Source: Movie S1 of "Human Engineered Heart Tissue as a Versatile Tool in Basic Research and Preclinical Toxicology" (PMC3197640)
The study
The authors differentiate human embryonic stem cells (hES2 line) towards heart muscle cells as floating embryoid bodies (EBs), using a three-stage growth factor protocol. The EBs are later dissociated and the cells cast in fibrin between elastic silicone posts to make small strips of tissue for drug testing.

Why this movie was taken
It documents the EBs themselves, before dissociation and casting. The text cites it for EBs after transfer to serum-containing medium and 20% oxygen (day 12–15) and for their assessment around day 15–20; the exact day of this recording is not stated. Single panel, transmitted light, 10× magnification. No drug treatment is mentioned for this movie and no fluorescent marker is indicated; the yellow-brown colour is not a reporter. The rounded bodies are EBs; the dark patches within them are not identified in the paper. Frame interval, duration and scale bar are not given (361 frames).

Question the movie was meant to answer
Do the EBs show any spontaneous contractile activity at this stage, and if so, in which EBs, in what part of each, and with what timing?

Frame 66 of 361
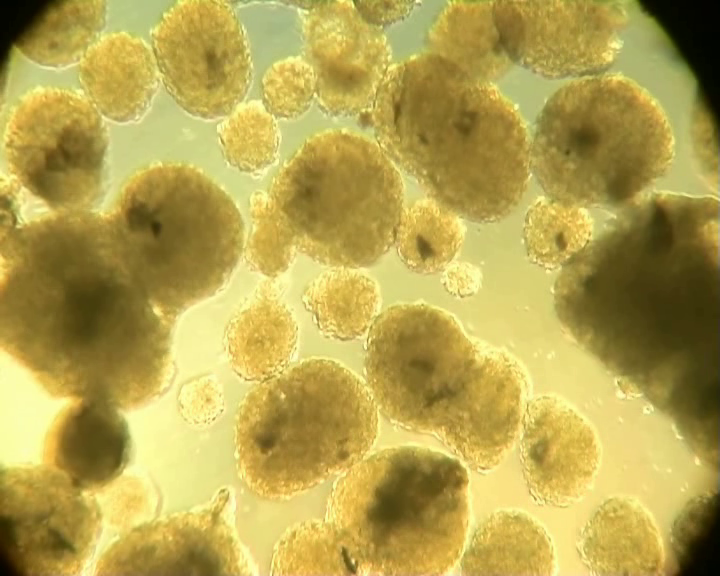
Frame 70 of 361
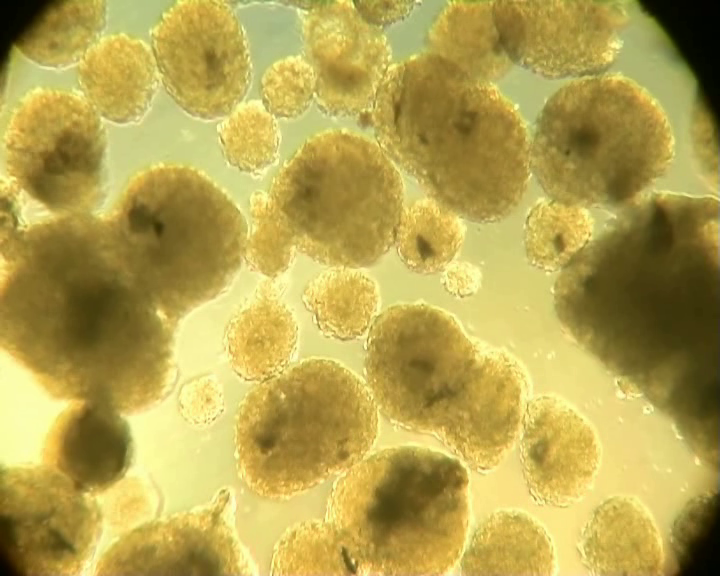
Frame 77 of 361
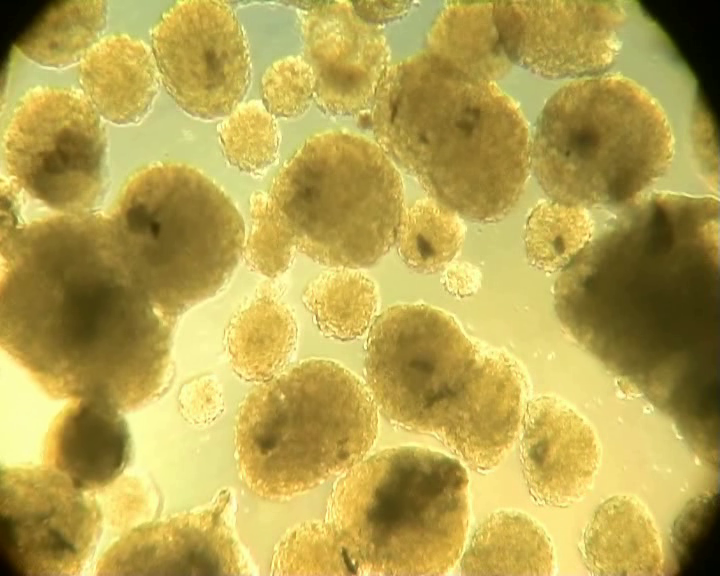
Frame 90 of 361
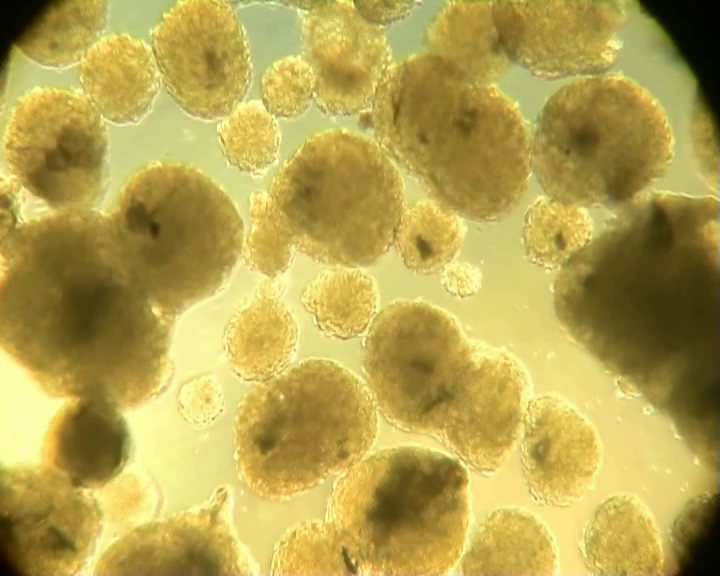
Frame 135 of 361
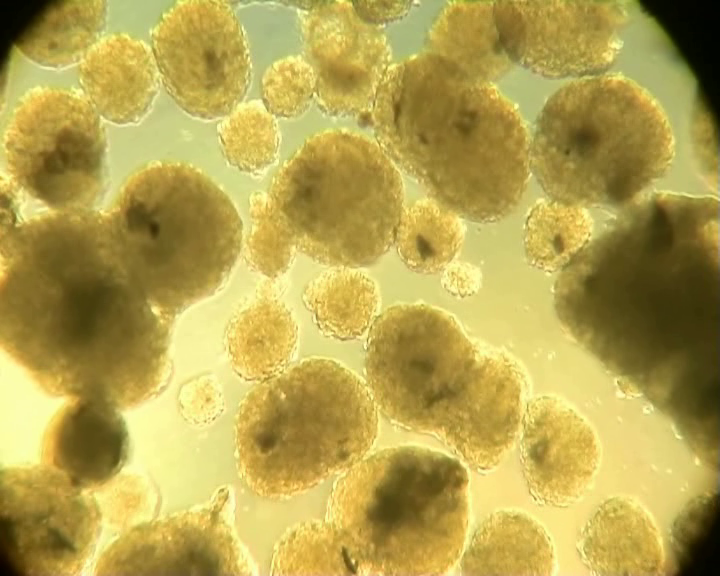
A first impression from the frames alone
The cluster shifts almost as a rigid unit, which needs an external reaction or an unseen counter-moving part. In each of four beats the upper lobe, main mass and sphere move the same way toward the field centre and return, with little change at the notch, while the loose body beside them stays put. Muscle shortening inside a freely floating body should draw parts toward each other and cannot simply translate the whole. The cluster is therefore probably anchored to the dish or to tissue outside the field, or rolls slightly. The real contractile patch may lie beyond the field edge.

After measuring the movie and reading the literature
Beating tissue clump shifts while slightly deforming
On all four filmed beats one clump of fused embryoid bodies shifts about 4–7 pixels one way and returns, but it also deforms by a few percent, and many neighbouring bodies shift in a similar though less uniform way, so the film does not show that a hidden contracting part or an anchor is needed.

Whether the clump is attached, and what lies beyond the left edge, cannot be tested from this film. What can be tested is how it moves.

The large fused clump at the left of Movie S1 beats four times. On 4 of 4 beats its lobe, main mass and sphere shift right and down by roughly 4–7 px and return to within about half a pixel. No part opposes the mean in a smoothed flow field, the loose body moves about 0.4 px, and distant bodies hold still. The first reader saw the gross motion correctly.

'Rigid' is too strong. On 4 of 4 beats part of the upper lobe shortens by 3%, the left of the main mass by about 1%, and another span lengthens by 2.5%. A synthetic rigid shift with blur does not give such changes, and even a rigid turn and tilt in depth leaves about 1 px unexplained, whichever landmark is dropped 0.65 px or more. Yet the visible clump as a whole does not shorten: its average strain is slightly positive. The film shows local deformation, not whether it is active or passive; overlapping layers remain an untested source of error.

The step from co-directed motion to an anchor or hidden counterpart is not established. A soft body in fluid can shift and return when it changes shape unevenly, and this one carries neighbours along. In the same field 11 of 17 other regions shift with coherence of 0.80 or more; one EB wholly in view moves 3 px with no opposed pixels while its bottom outruns its top. Those EBs also lie near neighbours. Against my reading, the clump is more uniform (0.98–0.99) than all 17 (at most 0.96) and moves farthest, so an off-field driver stays possible at about one in five. Simple shortening there should pull the clump leftward, however, and no lag from the left was resolved. The method does find opposed motion: in two regions here and in the strip of Movie S2.

A slight tilt may contribute: fine contrast falls 12–16% at peak, though compression blur is not excluded and no parallax was found in the core.

The source paper reports only that EBs beat; no figure opened plots EB motion. Related work measures contact coupling of spheroids or cluster displacement. This is most likely ordinary uneven beating in a crowded dish. A wider view, focus steps and filming the clump alone would settle it.

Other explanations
1. Main contractile patch beyond the left edge, visible part largely passive: about 20%. For: the edge cuts the cluster; uniform motion exceeds all 17 comparison regions; no opposed motion. Against: deformation inside the view on 4 of 4 beats (could be passive); no resolved lag from the left, since half-rises differ by less than one frame; simple shortening toward an off-field part would draw the visible part left, whereas it moves right/down, so bulging, bending or turning would be needed. Not excluded.
2. Anchor to dish as main cause: about 10%. For: return to about 0.5 px. Against: reversible shape change gives the same return; EBs were made in ultra-low-attachment flasks, though the filming dish is unstated. Untested.
3. Roll or tilt: a contributor, about 40% (overlaps with others); not sufficient alone as rigid motion. For: contrast drop. Against: fine and broad detail in the core move alike (5.1, 4.0 vs 5.1, 3.7 px). The sphere shows a small difference (dy 4.46 vs 5.02 px). 
4. Camera shift or repeated frames: below 1%. The right dark mass and EB at (600,135) move 0.3 px or less; no duplicates.
5. Tracking error from overlapping semi-transparent layers as a source of apparent strain: about 5–10%; blur and shift alone were tested and fail, overlapping layers were not.

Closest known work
Nearest opened: PMC8313529 (passages): beating heart spheroids pressed between plates, pairs couple through contact. Same: contact mechanics between beating bodies. Differs: imposed compression; no whole-body shift of free clusters in passages read. PMC10643565 (passages): optical-flow displacement of cardiomyocyte clusters over focal planes and angles; differs: hydrogel-held. PMC8633008 (passages): marker trajectories on beating mouse EBs; beat rate and speed, not shift versus strain. PMC5618030 (passages), PMC12079401 (passages): pixel-change beat traces. PMC5929561: listing only, not opened. Left as new: only the measured split into common shift and local deformation for one cluster; no new mechanism.

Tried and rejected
Camera shift: rejected. In-plane rigid rotation: adds 0.2%. Rigid 3D motion with tilt: leaves 0.89–1.14 px; fitted tilt direction varies from beat to beat. Start site from rise times: unresolved, under one frame, except late vertical motion of the lobe dark spot. Fine-versus-coarse parallax: no clear difference in the core. Whole-cluster affine strain is only +0.6 and +0.8% (residual 1.3 px), both slightly positive, so no net shortening of the visible cluster as a whole: this counts against a simple global contraction. Some landmark pairs barely change (core to sphere, lobe top to core). Divergence maps are smoothed and edge-sensitive, so not used. The first tracking script failed, replaced by a check. Frame rate and scale unknown.

